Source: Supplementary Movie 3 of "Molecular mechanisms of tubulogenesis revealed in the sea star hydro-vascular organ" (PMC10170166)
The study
The authors use live imaging, drugs and gene knockouts in embryos and larvae of the sea star Patiria miniata to study how the hydro-vascular organ, a pair of epithelial tubes that arise from the tip of the developing gut, is built.

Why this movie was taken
It is part of the basic description of the tube epithelium early in tube formation. It shows the anterior side of the growing tubes in a live late gastrula; no perturbation is described. Nuclei (H2B-GFP) are cyan and actin (LifeAct-mCherry) is magenta; the colour key is stated for a companion movie and matches these frames. Coloured, numbered lines are tracks of individual cells added by the authors. Single panel. The printed clock is in hours:minutes and runs from 00:00 to 06:30 over 79 frames, so about 5 min per frame. Scale bar 20 µm. Probably spinning disk confocal; whether this file is a projection is not stated.

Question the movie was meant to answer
How do individual cells at the anterior side of the tubes behave over several hours, in their position, shape and actin?

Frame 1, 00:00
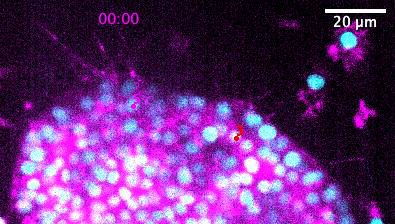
The anterior end of the developing gut is an epithelium about to be shaped into two hydro-vascular tubes. Its cells normally point their apical faces toward a central lumen and their basal faces toward the blastocoel, the matrix-filled body cavity. Such a sheet can lengthen into tubes by cell division, cell rearrangement, shape change or active crawling. Following single cells for hours, with H2B-GFP for nuclei and LifeAct-mCherry for filamentous actin, should help show which of these occur.

At this starting point the epithelium is a broad, continuous dome, with nuclei packed at several depths and no obvious split into two tubes in this view. Nuclei differ in size and brightness, which may reflect focal depth, reporter level or cell-cycle stage. LifeAct fills the tissue between them, too diffusely to resolve cell borders. Along the left part of the anterior margin, cells extend thin actin-containing processes into the blastocoel, probably filopodia sensing or gripping matrix, though processes of nearby mesenchyme could contribute.

Isolated cells in the blastocoel, with round nuclei and ragged actin protrusions, are probably mesenchyme; in this species, patches of the mesodermal archenteron express genes expected of mesenchyme that has yet to ingress [PMC10396339]. The authors have begun tracking cell 3 just inside the right anterior margin and cell 5 near the apex; one frame cannot yet reveal motion.

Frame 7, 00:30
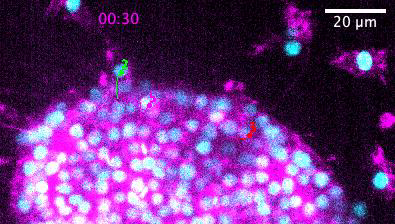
A cell at the anterior margin is leaving the epithelium, probably by epithelial-to-mesenchymal transition. Cell 2 sits just within the margin at 00:10, then its nucleus moves about 9 µm outward into the blastocoel by 00:30 while the dome's edge largely stays put, so tissue growth does not explain the shift. LifeAct-rich processes project ahead of and beside it, consistent with actin-based protrusion and traction on matrix, though the long strand seen at 00:20 could also belong to the mesenchyme cell arriving nearby.

Cells 3 and 5 remain in the sheet and shift sideways by about 5 µm, partly along with their neighbours, so independent crawling is not established.

The blastocoel cells behave as motile mesenchyme: one approaches the right flank until 00:10, then retreats, while another repeatedly reshapes its protrusions.

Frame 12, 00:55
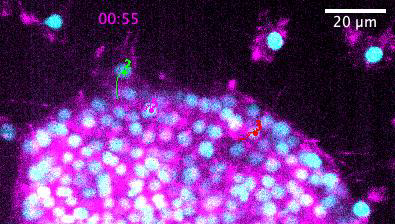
Cell 2 has paused just outside the epithelium. After its rapid exit, its nucleus stays within about 2 µm of its 00:30 position, yet thin LifeAct-rich strands lie beyond it by 00:50. It is probably still probing the matrix, perhaps held by adhesions to the sheet. The pause suggests that detachment and migration are separate steps.

A second cell seems to leave at the left margin: its nucleus, still against the sheet at 00:30, moves about 4 µm outward and is clearly separated by 00:55. An adherent mesenchyme cell letting go would look similar.

Cells 3 and 5 remain epithelial. Cell 3 moves about 2 µm while neighbours shift the same way, so tissue flow or drift explains it as well as crawling. Fine actin processes now also project from the right flank, so protrusion is not confined to exiting cells.

Two mesenchyme cells above the dome come into contact at 00:40, then one fades from view, probably by leaving the focal plane.

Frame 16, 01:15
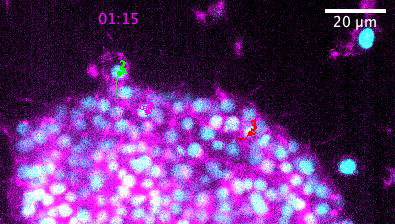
A mesenchyme cell beside the right flank migrates toward the epithelium by what looks like protrusion-led crawling. At 01:05 it pushes a thick, LifeAct-rich lobe toward the sheet. Its nucleus jumps roughly 9 µm by 01:10, and by 01:15 occupies about the spot the lobe held, as expected if the lobe gripped matrix and the cell body was pulled after it. A second nucleus at the field edge at 01:05 makes this identity probable, not certain.

Cell 2 remains paused. LifeAct signal bridges it to the margin from 01:05 while processes arch outward, supporting the idea that it is still tethered and probing.

Within the sheet a cell is probably dividing. Two narrow, parallel H2B plates lie about 10 µm apart at 01:05 on either side of a brighter, unrelated nucleus, as in late anaphase. By 01:15 they are about 12 µm apart and one has rounded into a small nucleus while the other is still flat. No metaphase plate was seen beforehand, but moving apart and rounding fit daughter nuclei re-forming. Cells 3 and 5 show no net movement beyond jitter.

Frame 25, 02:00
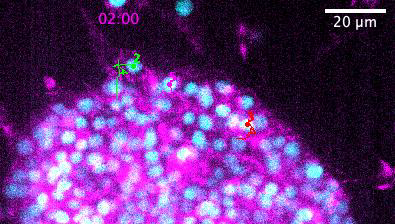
Cells 2 and 5 become motile, each with a LifeAct-rich protrusion on the side it then moves toward. Cell 2 ends its pause: its nucleus lifts about 4 µm outward between 01:20 and 01:30, holds, then slips about 5 µm along the surface toward cell 5 by 02:00, after an actin loop appears on that side at 01:45. Actin still links it to a margin cell below, so it is probably dragging a tether rather than detached. The long strand beside it may instead belong to a mesenchyme cell whose nucleus enters along it.

Cell 5 travels roughly 12 µm to the margin. Some of its outward motion is shared, because nearby margin nuclei also advance about 5 µm, but they shift less sideways. An actin lobe caps its outer side at 01:45, so active rearrangement toward the basal surface is likely.

At the left margin another cell slips away. Its nucleus lies against the sheet at 01:15, is stretched along its outward path by 01:20–01:30, and leaves the field by 01:40 after about 6 µm. It may be exiting, or mesenchyme that had rested there.

Cell 3 shifts only about 2 µm. Motility therefore differs between cells of one sheet.

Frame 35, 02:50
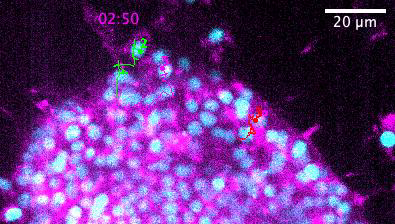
The anterior margin is now advancing as a patch, while cells outside it crawl in bouts. Cell 5 moves about 6 µm outward and its immediate, unnumbered neighbour about 8 µm, while nuclei on the lower right flank barely shift. This argues against whole-sample drift and suggests a local bulge, perhaps from pulling by protrusive cells or crowding behind them. Another nucleus brightens just beyond cell 5 from 02:40, but it may be entering the focal plane.

Cell 2 lifts 3–4 µm by 02:10, holds until 02:25, advances roughly 6 µm by 02:40, then falls back 3–4 µm by 02:50. That recoil fits lost grip on matrix, or a still-attached tether, though the link is not resolved.

A probable mesenchyme cell crawls some 10–12 µm across the apex, with LifeAct-rich processes reaching toward the epithelium, probably transient adhesions. Right-flank cells bear long actin processes that look shorter by 02:50. Cell 3 shifts only about 3 µm.

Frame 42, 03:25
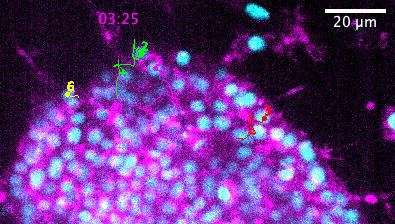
A cell on the left anterior margin, newly tracked as cell 6, now appears to lead with actin. A thin LifeAct process about 15 µm long reaches into the blastocoel beside it by 03:10, while its nucleus barely moves. Between 03:15 and 03:25 the nucleus shifts about 3 µm along that side. This order fits a protrusion gripping matrix and then pulling the cell body, though the process's base is not resolved.

The apical patch stops advancing as a whole, but cells emerge from it. Cell 2 only wavers by 1–2 µm, while cell 5 moves about 3 µm toward it. Cell 5's neighbour, the nucleus that advanced with the margin, lies just outside the sheet from about 03:05. It can be followed from within the margin, so it is more likely a cell exiting than mesenchyme arriving; its brightening over these minutes suggests it also rises into focus.

Nuclei on both flanks move outward by about 2 µm, so the dome may be widening, and cell 3's similar shift needs no crawling of its own. Mesenchyme cells pass in and out of focus above.

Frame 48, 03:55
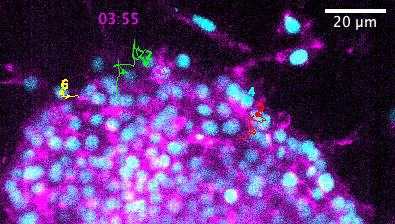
Cells continue to leave the left anterior margin, most likely by further rounds of EMT. A nucleus between cells 6 and 2 moves steadily outward by about 4–5 µm and is separated from the sheet by 03:55. Another appears beyond cell 6 at 03:40 and drifts outward, though it could be mesenchyme rising into focus. Cell 6 itself advances only about 2 µm. Cell 2 holds until 03:50, then drops 2–3 µm back toward the margin, a second fallback that fits weak grip or a remaining tether.

A cell divides just inside the right flank. Its H2B narrows to a plate by 03:40, splits into two plates about 8 µm apart at 03:45, and these separate to about 11 µm at 03:50. This is metaphase to anaphase, so the epithelium adds cells while others leave its margin.

A mesenchyme cell off the right flank retreats quickly, about 12 µm between 03:40 and 03:50, then slips back 3–4 µm. By 03:55 a LifeAct-rich process nearly 20 µm long runs from it almost to the sheet near cell 4. The process is probably adherent and under tension, though its attachment is not resolved. Cells 3 and 4 stay nearly in place.

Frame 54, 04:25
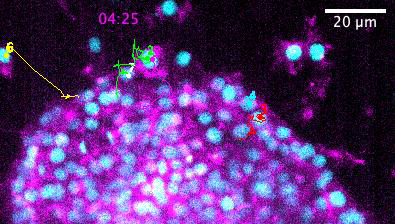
Cell 6 completes its exit from the left anterior margin and migrates away quickly. It barely moves until 04:00. By 04:05 its nucleus is stretched along the line of a LifeAct-rich process reaching into the blastocoel, and it then travels about 19 µm along that line by 04:15 and stops. This fits release of adhesion to the sheet followed by traction, with the nucleus pulled through tight matrix, although a nearby faint nucleus makes a tracking swap possible. The unnumbered cell noted earlier between 6 and 2 drifts some 6 µm farther outward.

Cell 5 lifts about 5 µm until its nucleus overlaps that of cell 2 by 04:15, with abundant LifeAct around the pair, so the two probably touch. Cell 2 only wavers, and cell 5's former neighbour stays outside the sheet beside them.

In the left side of the dome another cell divides: a bright H2B plate at 04:15 gives way to two parallel plates 8–9 µm apart at 04:20–04:25, as in anaphase.

The right-hand mesenchyme cell loses its long process after 04:05. It then overlaps its neighbour at 04:15 and separates from it, probably after brief contact. Cells 3 and 4 stay in the sheet.

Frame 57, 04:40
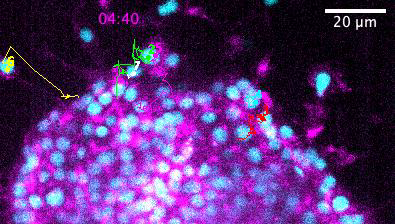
A mesenchyme cell off the right flank crawls back along the epithelium, again with actin leading. At 04:30 a LifeAct-rich process about 15 µm long extends from it down the flank. Over 15 minutes its nucleus follows by roughly 10 µm, mostly in the first 10, and turns teardrop-shaped with the point toward the process. This suggests front traction through tight matrix, with the nucleus as the cargo that resists. Its former neighbour dims and disappears by 04:35, probably out of focus.

The left-side division completes: both H2B plates become oval, then small and round, while staying about 10 µm apart, as expected for telophase and daughter nuclei re-forming.

Near cell 4 an extra nucleus appears at the margin at 04:35, from below or by division. By 04:40 a LifeAct-rich cap lies outside cell 4, which has moved only about 2 µm, so it may be starting to protrude. Cell 7, newly tracked at the margin beneath cell 2, barely advances. It is not the unnumbered cell that left between 6 and 2, which drifts another 4 µm into the blastocoel. Cell 6 only slides about 3 µm after its sprint.

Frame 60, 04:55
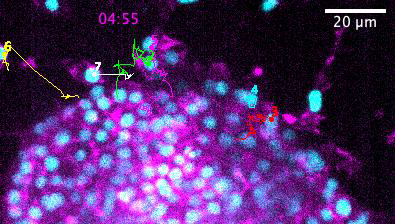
Two cells now migrate away from the left anterior side, each after a pause. The unnumbered cell that left between 6 and 2 waits until 04:45, then its nucleus travels about 14 µm farther into the blastocoel by 04:55. Cell 7 breaks from the margin in the same interval. Its nucleus wavers until 04:50, when a LifeAct-rich process over 20 µm long points away from the sheet beside it. By 04:55 the tracked nucleus lies 11–12 µm farther that way, with actin ahead of it, as expected for front traction. At 04:50 its H2B has a smaller, fainter companion on the side of travel and only one nucleus remains afterwards, so either one nucleus was squeezed into two lobes or a swap occurred.

Cells 2 and 5 overlap until 04:50, then two nuclei appear about 6 µm apart. They are probably the same neighbours separating.

The right-flank mesenchyme cell advances about 6 µm. It becomes bipolar: actin reaches the margin near cell 3, while a long process trails behind and thins by 04:55, probably a rear still gripping matrix.

Cell 4's actin cap is gone by 04:45 without an exit, which weakens my suggestion that it was starting to protrude.

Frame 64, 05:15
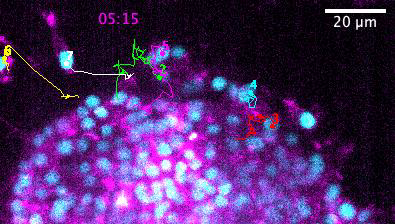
Cell 7 is now crawling through the blastocoel in bouts and steers by redirecting its actin. Its nucleus advances about 4 µm by 05:00, with LifeAct concentrated at its front, then nearly stalls by 05:05 as a lobe forms facing away from the sheet. By 05:10 a process extends that way, with a short actin tail toward the epithelium. The tail is almost gone by 05:15, when the nucleus turns and moves about 4 µm toward a process roughly 15 µm long. This order fits new front adhesion and traction, together with rear release.

The right-flank mesenchyme cell follows a similar cycle. Its rear process disappears by 05:05 as its nucleus rounds up, probably because tension is released. Ruffled lobes then face the sheet, and the nucleus moves about 3–4 µm that way by 05:15.

Cell 2's nucleus dims and its track slips 2–3 µm toward the margin, so another fallback is possible, though overlap with cell 5's neighbourhood makes its position uncertain. Cells 3 and 4 stay in the sheet.

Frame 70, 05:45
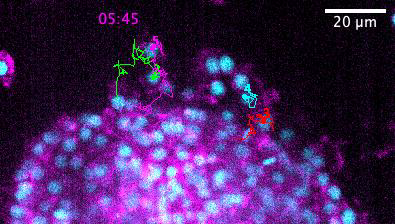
The cells outside the anterior margin redistribute toward cell 4. Cell 5's former neighbour and a second nucleus that appears beside it at 05:25 travel about 11–13 µm away from cell 5 between 05:30 and 05:45, ending side by side with LifeAct-rich lobes next to them. A nucleus beside cell 4 meanwhile lifts 3–4 µm outward by 05:30 while another beneath it stays put, so the margin there may also be loosening. These cells probably crawl over matrix or one another, though overlap at 05:40 makes identities uncertain. Cells 2 and 5 stay outside, and cell 4 barely moves.

Cell 7 confirms its actin-led cycle: its nucleus jumps 9–10 µm along the earlier process by 05:20, becoming teardrop-shaped. It then rounds up and slows within a LifeAct-rich rim, moves another 7 µm by 05:40 and leaves the field.

The left shoulder recedes about 5 µm; the sheet may be reshaping, though a focus shift could contribute.

A cell divides deeper than cell 3. Its oval nucleus gives way at 05:40 to two narrow, parallel H2B plates about 8 µm apart on either side of the nucleus's former position, and they separate to about 11 µm by 05:45, as in anaphase.

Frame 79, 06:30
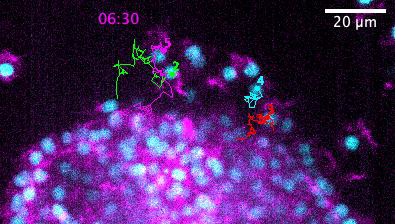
The cells outside the anterior margin now rearrange as a loose group, as expected for cells that have partly released one another but still make contacts. The cluster above cell 4 mostly jostles by 2–4 µm until 06:20. By 06:30 it has spread into an arc, with two overlapping nuclei lying several micrometres toward cell 5 and LifeAct-rich lobes at its outer edge and beneath it. Crawling over one another or over matrix would explain this, though close packing makes identities uncertain. Between the arc and the dome lies a space poor in nuclei and actin, much darker than at 05:15, so the group and sheet have separated in this plane, or the focus has shifted.

Cell 2 falls back about 4 µm by 06:00, then rises and shifts about 6 µm toward this cluster. At 06:30 a LifeAct strand runs from it toward the sheet, probably a tether or trailing rear. Cell 4 lifts only 3–4 µm and cell 3 remains at the margin.

A right-hand mesenchyme cell travels about 12 µm toward the flank by 06:20, its nucleus elongated at 06:15, then stops, repeating the crawl-and-pause cycle.

The division deeper than cell 3 completes: by 05:55 both H2B plates have become small, compact nuclei about 10 µm apart, and they persist as rounded daughters.

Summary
The anterior hydro-vascular epithelium behaved as a sheet that reshapes and divides while releasing cells into the blastocoel, probably by epithelial-to-mesenchymal transition. LifeAct-rich protrusions often appeared on the side a cell then moved toward, as expected if they grip matrix and pull the body forward. Cell 2 left by 00:30, then alternated pauses, advances and fallbacks, probably because it stayed tethered. Cell 5 moved from within the sheet to its margin by 02:00 and joined cell 2 outside by 04:15; an unnumbered neighbour emerged by about 03:05. Cell 6 sprinted about 19 µm between 04:05 and 04:15. Cell 7 (11–12 µm) and an unnumbered cell that had left earlier (about 14 µm) sprinted by 04:55, though swaps with nearby nuclei are possible for 6 and 7. From 05:25 cells already outside spread from cell 5 toward cell 4, forming a loose arc over a dark space by 06:30. Cells 3 and 4 mostly stayed at the margin. Mesenchyme crawled in bouts beside them. At least three divisions (03:40, 04:15 and 05:40) and a probable fourth (01:05) occurred within the sheet, so proliferation accompanies exit.

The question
The movie answers this partly. Anterior cells behave differently from one another. Cells 2, 5, 6 and 7 end up outside the sheet (compare 00:00, 01:15, 04:15 and 04:55), whereas cell 4 moves only about 5 µm. Cell 3 ends about 14 µm from its start, a slow drift partly shared with neighbours, so crawling is not proven. Exits often come with actin processes and irregular, stop-and-go paths. Position is therefore well shown for some cells. Shape is less so: LifeAct is too diffuse to outline cells within the sheet, so shape is inferred from nuclei and from isolated cells. Crowding and focus changes limit identity, and the movie does not show whether exits or divisions lengthen the tubes.

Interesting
First, exit looks like stalling followed by sudden release, with cell 6's nucleus stretched along an actin process at 04:05 and two more cells pausing, then sprinting by 04:55. Loss of the last adhesions may limit exit. I am moderately sure of the sequence, less of the cause. Imaging cadherin and membrane at shorter intervals, then cutting tethers by laser, would test it.

Second, released cells follow two courses: some disperse singly from the left, while cells 2, 5 and their neighbours stay near the sheet and spread as a loose group. They may keep adhesions that the dispersing cells lose, or may differ in fate. The sheet edge also recedes beneath them, which could be reshaping or a focus shift. Confidence is low; whole-volume lineage tracking with EMT reporters in several embryos would decide.

Third, mesenchyme cells extend long processes toward the flank (03:55, 04:55) and repeatedly return. They might signal to, pull on or remodel matrix around the epithelium. The approaches are clear; contact and function are not. Membrane imaging could establish contact, and ablating these cells, then measuring margin shape and exits, could test their role.

